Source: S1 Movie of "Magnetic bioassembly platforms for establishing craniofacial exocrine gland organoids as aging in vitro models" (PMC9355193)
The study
The authors describe a step-by-step protocol that takes primary cells from lacrimal or salivary glands of 3- to 5-month-old pigs, grows them as flat cultures in a medium meant to favour epithelial cells, loads them with magnetic nanoparticles, and uses magnets in a method called magnetic 3D bioprinting (M3DB). Later steps use etoposide to model ageing; the caption mentions no such treatment here.

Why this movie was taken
It documents the bioprinting step. Lacrimal gland (LG) cells, dissociated and mixed with magnetic nanoparticle solution, are in a 96-well plate with magnetic dots located under it. The view is a single panel that looks like transmitted light; no fluorescent marker is mentioned. Nothing in the frames is labelled, and the paper does not say what the large dark rounded area at the left is; it may be a magnetic dot, but this is unsure. The file has 466 frames; frame interval, total duration, magnification and scale are not given.

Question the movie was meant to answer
How do magnetized cells behave over time in a well with magnetic dots beneath it?

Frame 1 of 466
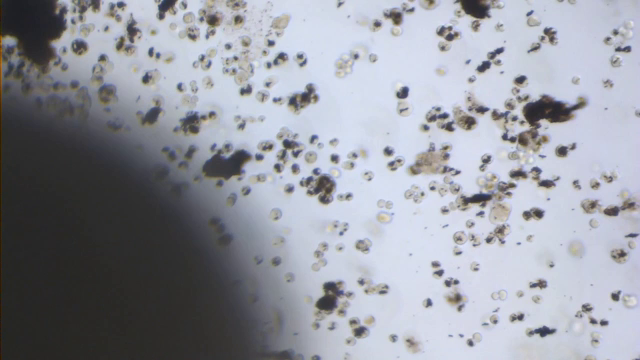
Lacrimal gland cells lifted from flat culture are here suspended singly and in small clumps, carrying magnetic particles that should let a magnet do the work of bringing them together. In the intact gland, secretory acini and ducts are held together by cell-cell junctions and a basement membrane. Dissociation breaks most of these contacts, and without a surface to spread on, cortical tension rounds each cell up, as nearly all are here.

Particles of this kind, typically iron oxide-based, usually stick to the membrane and may be taken up by endocytosis. Their absorbing deposits mark the load: some cells are almost filled, others hold a speck or short rod, and a few look clear. This view cannot separate internal from surface-bound particles. The largest opaque masses are probably particle aggregates with trapped cells, and the paler granular ones may be debris or undissociated tissue.

Magnetic force grows with particle load and field gradient, so heavily loaded cells should move first, opposed by viscous drag. The movie tests whether they gather over a dot; lasting adhesion would come later. For now the cells remain scattered, with no compact spheroid. The large shadowed region may be the magnet, but one frame cannot show whether cells are already drifting toward it.

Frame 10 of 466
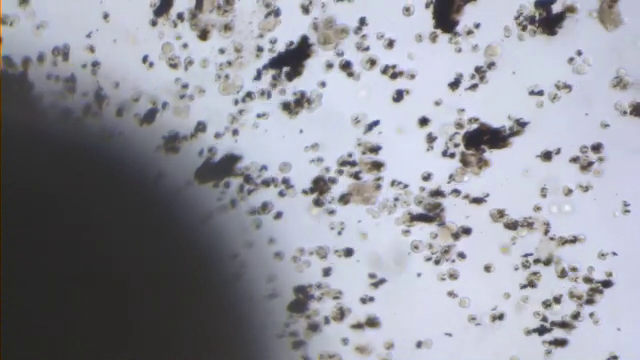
The cells and clumps are now converging on the shadowed region: material at the far side travels sideways toward it, while clumps beyond its upper edge move down into it. The largest opaque mass in view does so most plainly, sinking almost wholly into the shadow. Because the drift differs in direction and speed among neighbours, this is not a simple shift of the plate, and it supports a magnet there. Rounded cells without footholds cannot crawl like this, so the movement is passive.

Load alone does not set the pace. A second opaque clump, farther out, surges over the first few frames, then almost stops; a nearby particle-filled cell barely moves, yet a pale cell beside it with a single rod keeps going, as does the pale granular mass. Stalled pieces have probably reached the well floor, where friction holds them, while suspended ones glide on or are carried by flow dragged along by moving aggregates. That weakens my expectation that heavily loaded cells lead.

More material enters from the far side and the pale mass closes on a clump, but proximity does not yet show adhesion.

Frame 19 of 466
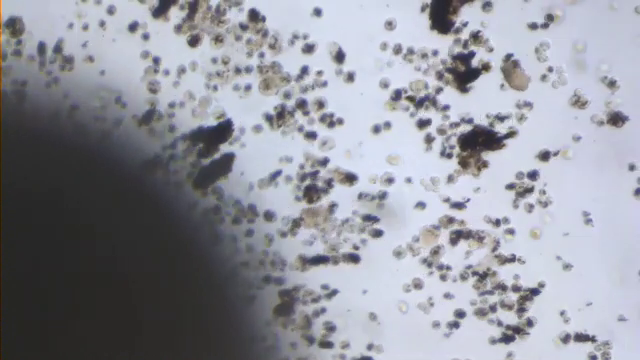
The magnetized cells and aggregates keep streaming toward the shadowed region, but they are now crowding behind slower ones. A large opaque clump descends to lie beside another near the region's edge, and the resident clump turns until their long axes are nearly parallel. Drifting cells catch up behind a nearly stationary cluster, so local groups form before the cells reach the probable magnet.

Load matters more than my last note allowed: a dark rod-shaped aggregate overtakes the pale cell beside it and travels roughly three times as far. Friction can still override load, probably explaining why the large opaque clump farther out stays nearly still.

Some loaded cells and particles line up in short rows. In a field, induced dipoles attract end to end and repel side by side, which could explain both the rows and the gap between the parallel clumps. The pale granular mass slides past its neighbour, so that contact had not become firm adhesion.

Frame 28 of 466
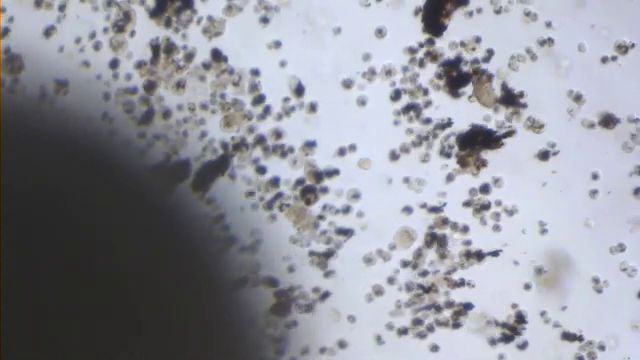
The magnetized cells keep passing into the shadowed region, as the large opaque mass did earlier, and do not stop at its rim. The upper of the two parallel clumps slides past its partner and sinks into the shadow, and a short row of loaded cells lower down follows. The edge is therefore no barrier, which fits a magnet outside the fluid with its strongest pull farther in.

The partner clump barely travels, and a loose group of cells streams down to its outer tip, lengthening its outline. A magnetized aggregate concentrates field at its ends, so this stalled clump may be acting as a small secondary magnet, although crowding behind an obstacle could look similar.

Farther out, two spiky aggregates arrive. One slows sharply as it reaches a group of cells, probably from floor friction or crowding; the other closes behind the pale granular mass, which is now lodged between it and a slow opaque clump. These are still loose pile-ups, without the rounding or compaction that adhesion would bring.

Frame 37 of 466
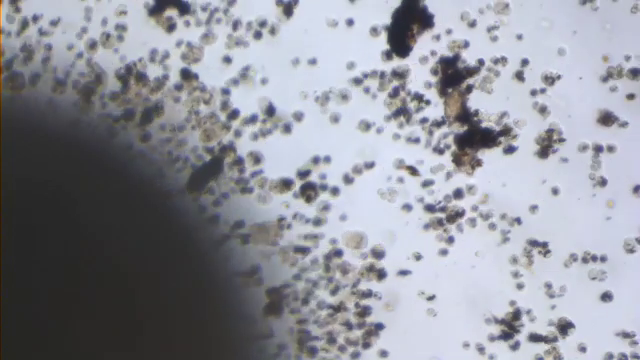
One large group of magnetized cells now moves as a coherent crowd, while some neighbours hardly advance. This loose group, midway out, glides inward and packs against cells near the shadow's edge, leaving cleared space behind. It slows by nearly half toward the end, probably from crowding and floor friction as it meets cells ahead.

A nearby row of cells travels inward without breaking, consistent with linked dipoles, while a cluster of clear cells beside it covers much less distance. Load thus helps set the pace, yet a pale round mass also keeps up reasonably well, perhaps swept along by flow around its neighbours. A large particle-marked cell near the probable magnet stays put, so floor contact may still override pull.

Farther out, the pale granular mass slips between the two opaque clumps and the spiky aggregate behind it closes onto the lower one, making an almost continuous bridge. Magnetic attraction and entanglement could explain this; its irregular outline shows assembly, not yet tissue-like compaction.

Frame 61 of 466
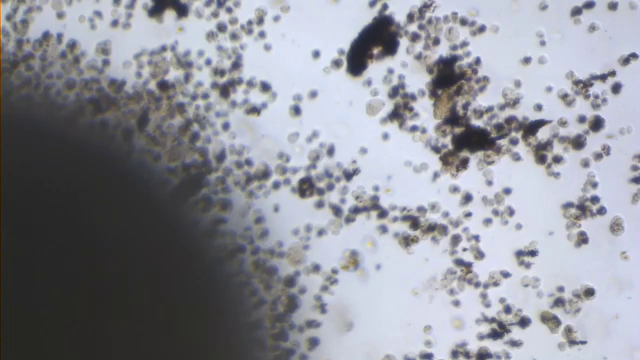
The magnetized cells are sorting into a dense crowd at the probable magnet and slower islands farther out. The packed group near the shadow's edge keeps sliding inward, leaving a wider clearing behind it. The formerly stalled clump there has also sunk most of the way into shadow, so its stop was temporary rather than firm anchorage.

One heavily loaded cell stays almost fixed while loosely linked cells travel in and collect around it. A looser group then arrives behind them, leaving a ragged strand of cells trailing outward. The loaded cell may attract neighbours magnetically, but an obstacle held by floor friction could also collect them. A small rosette of clear cells approaches quickly, then slows near this strand while keeping its shape, so some cell-cell contacts may have survived dissociation.

Farther out, the bridge creeps, and a pointed aggregate with a tail of cells comes up behind it; the large opaque clump above turns and drifts inward. Cells still look round and separate, so gathering precedes any visible compaction.

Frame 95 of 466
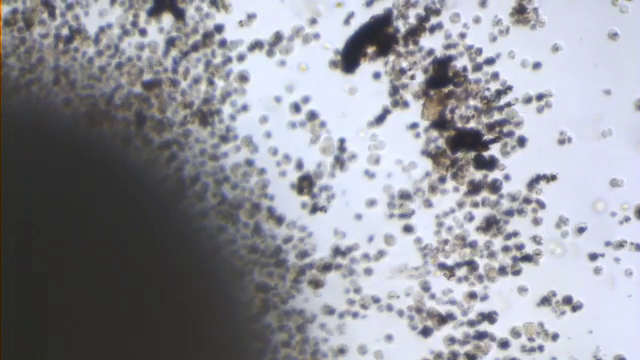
The magnetized cells now form two populations: a thickening inner crowd around the probable magnet and an outer band held up around stalled aggregates. The trailing strand comes apart. A granular group within it lingers, then speeds inward and joins the crowd, so those contacts were weak or the stall temporary.

The heavily loaded cell hardly moves, but many neighbours leave it for the crowd. It was therefore more a temporary obstacle than a lasting collector.

Farther out, a large granular cell arrives quickly, drops to about half its speed just outside the band, then picks up again and slips in with a short row of cells behind it. Braking at the margin is thus not always final; a neighbour giving way, or the pull of the row, could free it. Others pack behind a rod-shaped aggregate that remains almost fixed, probably because floor friction and crowding offset the pull. The pointed aggregate merges into the opaque bridge, and rows of loaded cells project from its outer side, as expected if induced dipoles align along the field.

The far field is thinning as its supply is drawn in. Individual rounded cells remain visible, so this is accumulation without clear spheroid compaction.

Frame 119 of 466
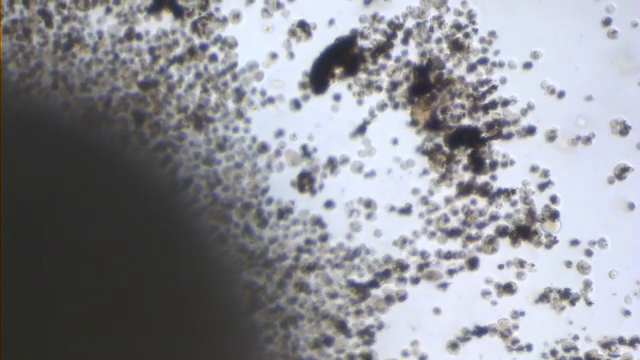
The outer band of magnetized cells is giving way in its lower half: loosely linked cells there stream inward and join the crowd, leaving clear fluid behind and one arm of cells still bridging the two. The upper half holds for most of this time. Its lower opaque clump does not move, but the large clump at the inner corner, almost still at first, begins to creep and then breaks loose in the last few frames, gathering speed inward. Resistance at a few anchored pieces, probably floor friction, seems to set where the band persists, and one of these has just yielded.

New arrivals are braked where they meet this crowd. A densely loaded round cell arrives at nearly a cell diameter per frame and then slows to about half that at the margin. A granular cell trailing dark cells also slows there, and an opaque aggregate closes onto its tail. A thin-walled clear sphere, perhaps a swollen dying cell or a bubble, keeps pace with that aggregate, suggesting it is towed.

My remark that the far field was running out was premature, since sizeable clumps still arrive. Rounded cells remain distinct, so there is still no visible tissue compaction.

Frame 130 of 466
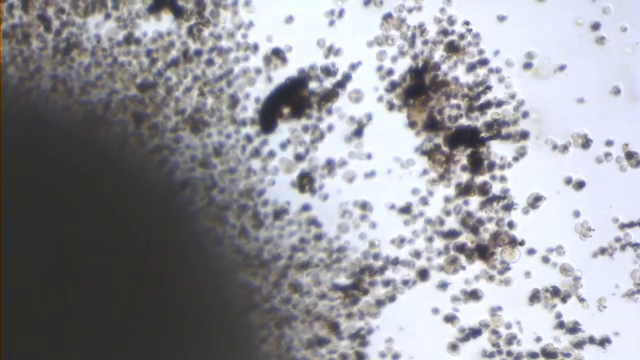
The band's upper half, which I said was holding, has now lost its inner corner. The large opaque clump glides quickly toward the crowd and slows to a creep as it meets the first cells there. A clear gap opens behind it, so its links to the band were weak, although a short tail and some granular cells travel with it. Late-arriving dark cells line up on that tail and lengthen it, as expected if the clump concentrates field at its ends, though flow drawn in behind it could also contribute.

Several small groups in the clearing stay fixed as it passes, probably held by floor contact. The band's lower opaque clump also stays put.

At the band's lower end, an aggregate moves inward with the clear sphere still beside it, strengthening the towing idea. Clumps keep arriving from farther out. The inner crowd barely shifts, and its cells remain separate and rounded: packing, not visible spheroid compaction.

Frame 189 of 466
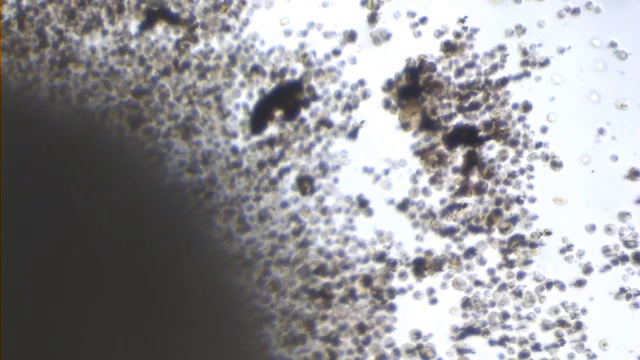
The magnetized cells are now queuing outward from the probable magnet. The inner crowd thickens into the clearing and surrounds the large opaque clump, which only creeps, as well as a small granular group that stays fixed. Cells already packed nearer the magnet probably block later arrivals, so the crowd grows at its outer margin.

The outer band persists because new cells replenish it. Its two upper opaque clumps barely move, while loaded cells and granular groups arrive quickly from farther out, then slow and pack behind them. Many short rows still point inward, as linked dipoles would. At the band's lower end, the aggregate moves in fast at first, then slows to a creep as it reaches the crowd, helping bridge the two populations. The clear sphere is soon no longer recognizable beside it, so I should withdraw the claim of strengthened towing.

Cells remain rounded and individually visible: the packing is denser, but there is no visible tissue-like compaction.

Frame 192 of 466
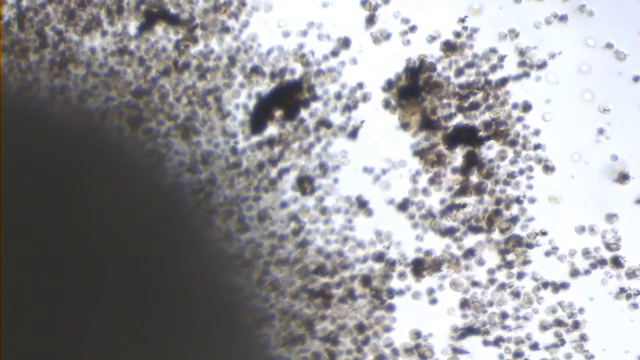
The outer supply of magnetized cells is still moving, while the inner crowd and the opaque clumps stay essentially fixed over this short interval. The jam is therefore local: particle-bearing cells travel freely through open fluid and brake only on contact with cells ahead. One elongated loaded cell shows this, approaching the outer end of a short row, slowing and docking there to lengthen it. Nearby, a large loaded clump and several smaller cells close their gaps behind a loaded cell, forming a nearly continuous inward-pointing row. Induced dipoles could favour end-to-end linking, though simple queuing would look similar.

Visible load again predicts speed poorly. Some pale cells, including a large vacuolated-looking one, keep pace with the dark clump, whereas two small darker cells in the open fluid beyond the band do not move as a clear ring-like body drifts inward beside them. The fixed cells are probably held by the floor; the pale movers may be carried by flow or hold particles too fine to see.

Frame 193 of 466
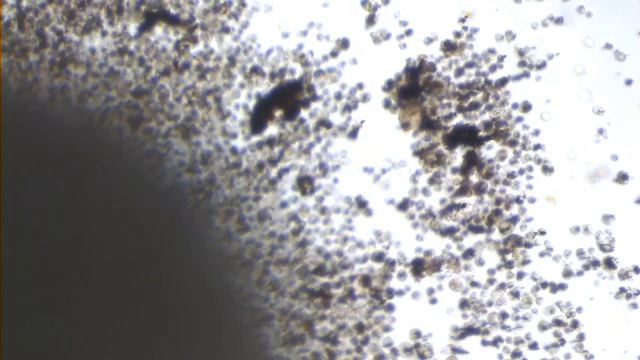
Over this single-frame step, the magnetized supply keeps advancing while the cells already jammed in the outer band and inner crowd hold still. In the lower stream, the large loaded clump, the vacuolated-looking cell and their neighbours move inward together with little change in spacing, so no new docking occurs.

Height above the floor probably matters as well as load. A blurred pale body, evidently out of the focal plane, slips past a heavily loaded cell that barely moves and covers roughly three times the stream's distance. It could be riding faster fluid above the floor, or carry particles too fine to resolve. The two small darker cells beyond the band remain fixed, consistent with floor contact. Clear ring-like bodies also drift inward, but more slowly than the stream. If they lack particles, weak flow moves them and magnetic pull adds speed to the cells, although differences in depth could also explain it.

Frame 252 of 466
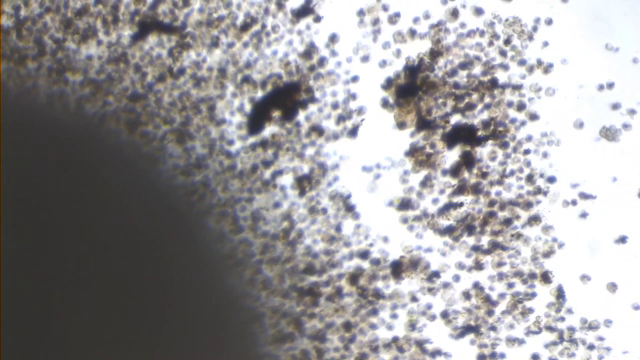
The outer band of magnetized cells is growing outward by accretion: the lower stream docks along its outer margin, and newcomers also fill in its upper end. The vacuolated-looking cell comes in quickly, then nearly stops at the margin, and the loaded clump near it likewise slows to a creep. Very different cells brake in the same place, so crowding now seems to set their pace more than visible load.

The band's two upper opaque clumps barely move and the clearing behind them persists, so arrivals are not pushing the jam forward. Small cells in that clearing also stay put, as floor contact would predict. At the lower end, the aggregate creeps inward and the bridge to the inner crowd becomes tighter. A new opaque clump reaches the inner crowd's upper edge.

Fewer cells now occupy the lower open fluid, although some still arrive. Cells remain rounded and distinct, with no visible spheroid compaction.

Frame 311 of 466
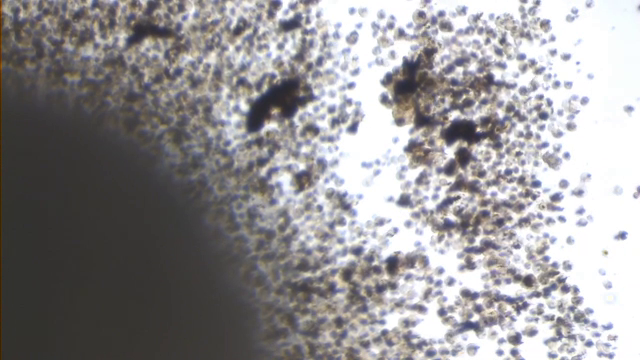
The outer band of magnetized cells keeps growing by accretion on its outward side, while its two upper opaque clumps stay locked in place. A pale granular mass shows that pull and resistance compete all along the path: it creeps through open fluid, then runs quickly inward and brakes as it meets the margin. It was probably dragging on the floor until it came free, though a change in local flow could also explain the burst. A spiky loaded cell arrives early and slows at the same edge, while a small dark cell just beyond it stays fixed, as floor contact would predict.

Later, a loose group packs behind a slowly advancing loaded cell at the band's lower outer corner, so the lower supply is not yet exhausted. The opaque clump at the inner crowd's upper edge sinks slightly farther in. The clearing persists, so added cells still do not push the jam forward, and cells remain rounded and distinct, without visible spheroid compaction.

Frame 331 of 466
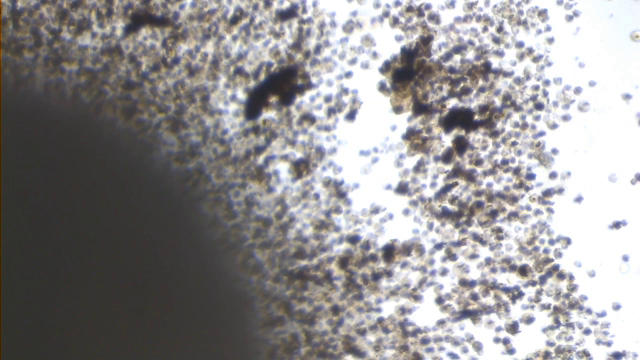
The magnetized cells are still piling up, but slowly now, and the jam itself holds its structure. The band's opaque clumps, the inner crowd and the small cells in the clearing keep the same spacing. Their shared gradual displacement does not point toward the shadow, so it is a drift of the view or plate, not a collective pull; the shadow's edge follows only about half as far, so a slight slide of the plate over the magnet is possible. Those small cells hold even their arrangement, as floor contact would predict.

Traffic continues around this fixed core. At the clearing's upper end, large granular cells enter the gap and lodge among the few there. Toward its lower end, pale cells fill spaces beside the bridge, joining band and crowd more closely. Cells thus seem to pass around the anchored clumps, probably because those routes offer less resistance, while the clearing behind them stays sheltered.

Outside the band, a small dark clump hardly moves against the fixed cells despite its load, probably because it drags on the floor. Cells remain rounded and distinct, so this is still packing without visible spheroid compaction.

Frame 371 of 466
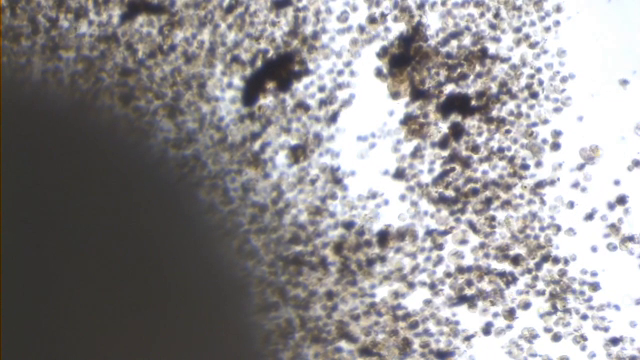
A fresh pulse of magnetized cells is reaching the outer band, while the jam itself holds its structure. A large pale granular clump enters from farther out and travels inward, then slows sharply in the last few frames as it reaches small stalled dark cells just outside the margin. A loose stream of dark cells and small clumps follows lower down, so supply rises and falls but has not run out. The clump travels well despite carrying little visible particle, again suggesting that flow or fine, unresolved particles help move it.

The opaque clumps and the small cells in the clearing keep nearly the same spacing, their shared displacement still not pointing toward the shadow. At the inner crowd's edge, though, a dark pointed cell group holds its place at first, then slides inward and packs closer to its neighbours, slightly widening the gap outside it. Some cells there were therefore only loosely held, and pull can still overcome friction locally. Cells remain rounded and distinct, showing no visible spheroid compaction.

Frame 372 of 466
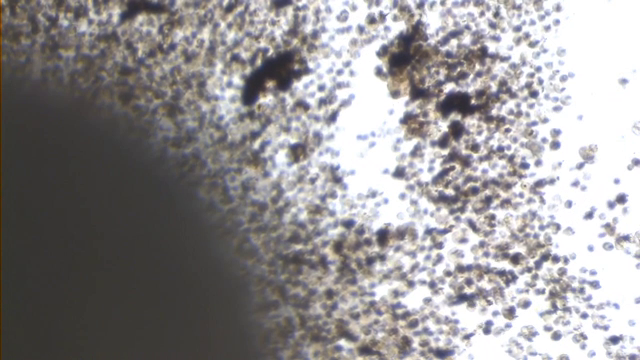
The newest pulse of lacrimal cells is not moving as one stream. Over this single-frame step, a pale granular clump, a larger granular-and-dark group and a few small cells toward the lower side shift inward together by about half a cell diameter, keeping their spacing. The heavily loaded round cell and its partner just above them stay practically fixed, as does the spiky dark clump nearer the band. My last note was therefore too broad in treating the dark arrivals as one following stream.

The large granular clump that led the pulse has nearly stalled, covering only about an eighth of that group's distance, close behind small dark cells that barely move. Even a large, lightly marked clump thus brakes on meeting held cells. Such a mixture suggests that floor drag holds some loaded cells while neighbours glide past, perhaps slightly higher in the fluid. Shared local flow could explain why the faster group keeps its arrangement, but so could weak linkage. The jam keeps its structure, and no new docking is visible.

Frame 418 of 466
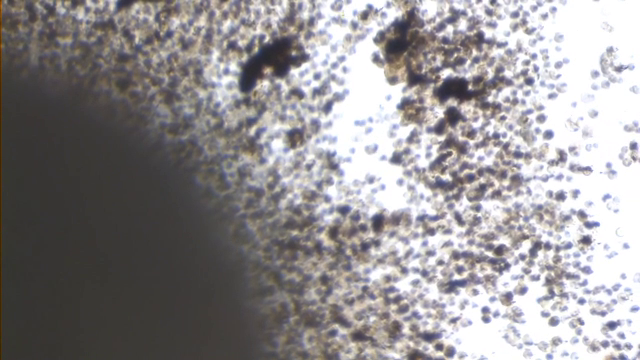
The lacrimal cells are still being drawn in, and some now get through the jam as well as stopping at its outer edge. A pale, lightly marked cell emerges on the inner side of the outer band, enters the clearing fairly quickly, then slows to a creep near the small fixed cells. It probably slipped between jammed cells or passed over them, then settled onto the floor, where drag rises. My idea that the clearing is fully sheltered by the anchored clumps was therefore too strong: the band is leaky, at least to single cells.

On its outer side, the band thickens as much of the latest pulse reaches the margin and fills in along its lower half. More granular and dark cells follow from farther out. The opaque clumps, the inner crowd and the small floor-held cells shift together with little change in spacing; the shadow's edge moves the same way but less far, so this is a drift of the view or plate and not a pull toward the magnet. Cells remain rounded and distinct, so any adhesion and spheroid compaction have yet to become visible.

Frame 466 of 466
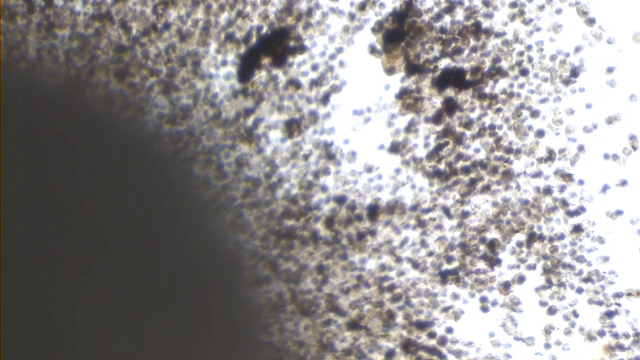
The gathering of lacrimal cells has almost come to rest as the movie ends, with a last gain along the band's upper outer margin. A large pale granular clump glides inward, slows and stops at that edge, while many lightly marked single cells fill the space around it. Beyond them the fluid thins, and most of the cells still there have stopped short of the band; only a few keep coming in. A dark group beyond the band hardly advances, probably because of floor drag.

Inside the band, the opaque clumps and the cells packed around them keep almost the same arrangement, apart from the shared drift. Added cells therefore extend the jam without visibly driving it inward. More pale cells occupy the clearing's lower end, which supports a slow leak through or around the band, although its upper part stays open.

The movie thus shows rapid but uneven gathering toward the probable magnet that runs down, limited by crowding, drag and a dwindling supply. Rounded cells remain distinct, so it ends before visible spheroid compaction. In mammary cell lines, blocking E-cadherin or actin assembly prevents spheroid formation (PMC6361217), so cadherin-based adhesion and an intact cortex are probably needed next.

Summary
Dissociated lacrimal gland cells carry magnetic particles, so a field gradient can gather them without crawling. At frame 1 they are rounded and scattered; by frame 10 cells and clumps drift toward the shadowed region, probably the magnet, and a large opaque mass has already sunk into it. Pull seems to compete with drag, floor friction and crowding. By frames 61–95 a dense inner crowd forms, while stalled opaque aggregates hold an outer band. Part of that band breaks away at frames 117–130, when a large opaque clump glides inward, leaving a clearing.

From frame 189 cells mainly queue: new arrivals brake at the margins, and the band grows outward around nearly fixed clumps. Supply comes in pulses, and a few cells pass the band into the clearing (frame 418). The whole process runs down: cells and clumps moving less than about a tenth of a cell diameter per frame rise from about 4% of those tracked at the start to about 80% by frame 190 and 98% near the end. A late displacement shared by the jam does not point toward the shadow, and is a drift of the view or plate. Cells stay rounded and distinct throughout, so the movie shows accumulation, without visible spheroid compaction.

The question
The movie answers this partly. Magnetized cells at first move about one cell diameter per frame toward one side, enter the shadow (frames 1–61), pack into a crowd (frames 95–189), then accumulate at its edge and behind a persistent outer band (frames 252–466) as motion dies away. Different speeds among neighbours rule out a simple plate shift.

Magnetic attraction is the likely cause, and a rounded shadow fits the cylindrical magnets used in this method (PMC4568483), but the magnet is not identified here and no magnet-free or particle-free control is shown, so flow may contribute. The opaque region hides what happens inside it. The image brightens in five abrupt steps (frames 84–372) until open fluid is saturated, so faint cells in the clearing and beyond the band can be missed. Real speeds cannot be given without frame interval and scale. Lack of compaction is no sign of failure: printed fibroblast spheroids contract after the magnet is removed (PMC4568483), a stage not shown here.

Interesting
1. Visible particle load predicts speed poorly: a pale body passes a dark cell that hardly moves (frames 192–193). Flow, height above the floor or unresolved particles could explain this, so unloaded cells might be recruited too. I am fairly sure of the pattern, unsure of the cause. Test: track cells in depth, measure iron per cell, and mix in labelled particle-free cells.

2. Opaque aggregates seed a lasting, leaky jam (frames 189–466), whose anchors creep inward by no more than about a cell diameter relative to small floor-held cells. They could make spheroids uneven in size or particle content. I am confident that the jam persists, less so that aggregates cause it. Test: filter the suspension or coat the floor against sticking, then compare gathering and spheroids.

3. Loaded cells form short, inward-pointing rows (frames 19–192). Induced dipoles could set the first cell contacts before adhesion; queuing is an alternative. My confidence is moderate. Test: rotate or remove the field, and block cadherins by removing calcium, to see whether rows turn, disperse or persist.

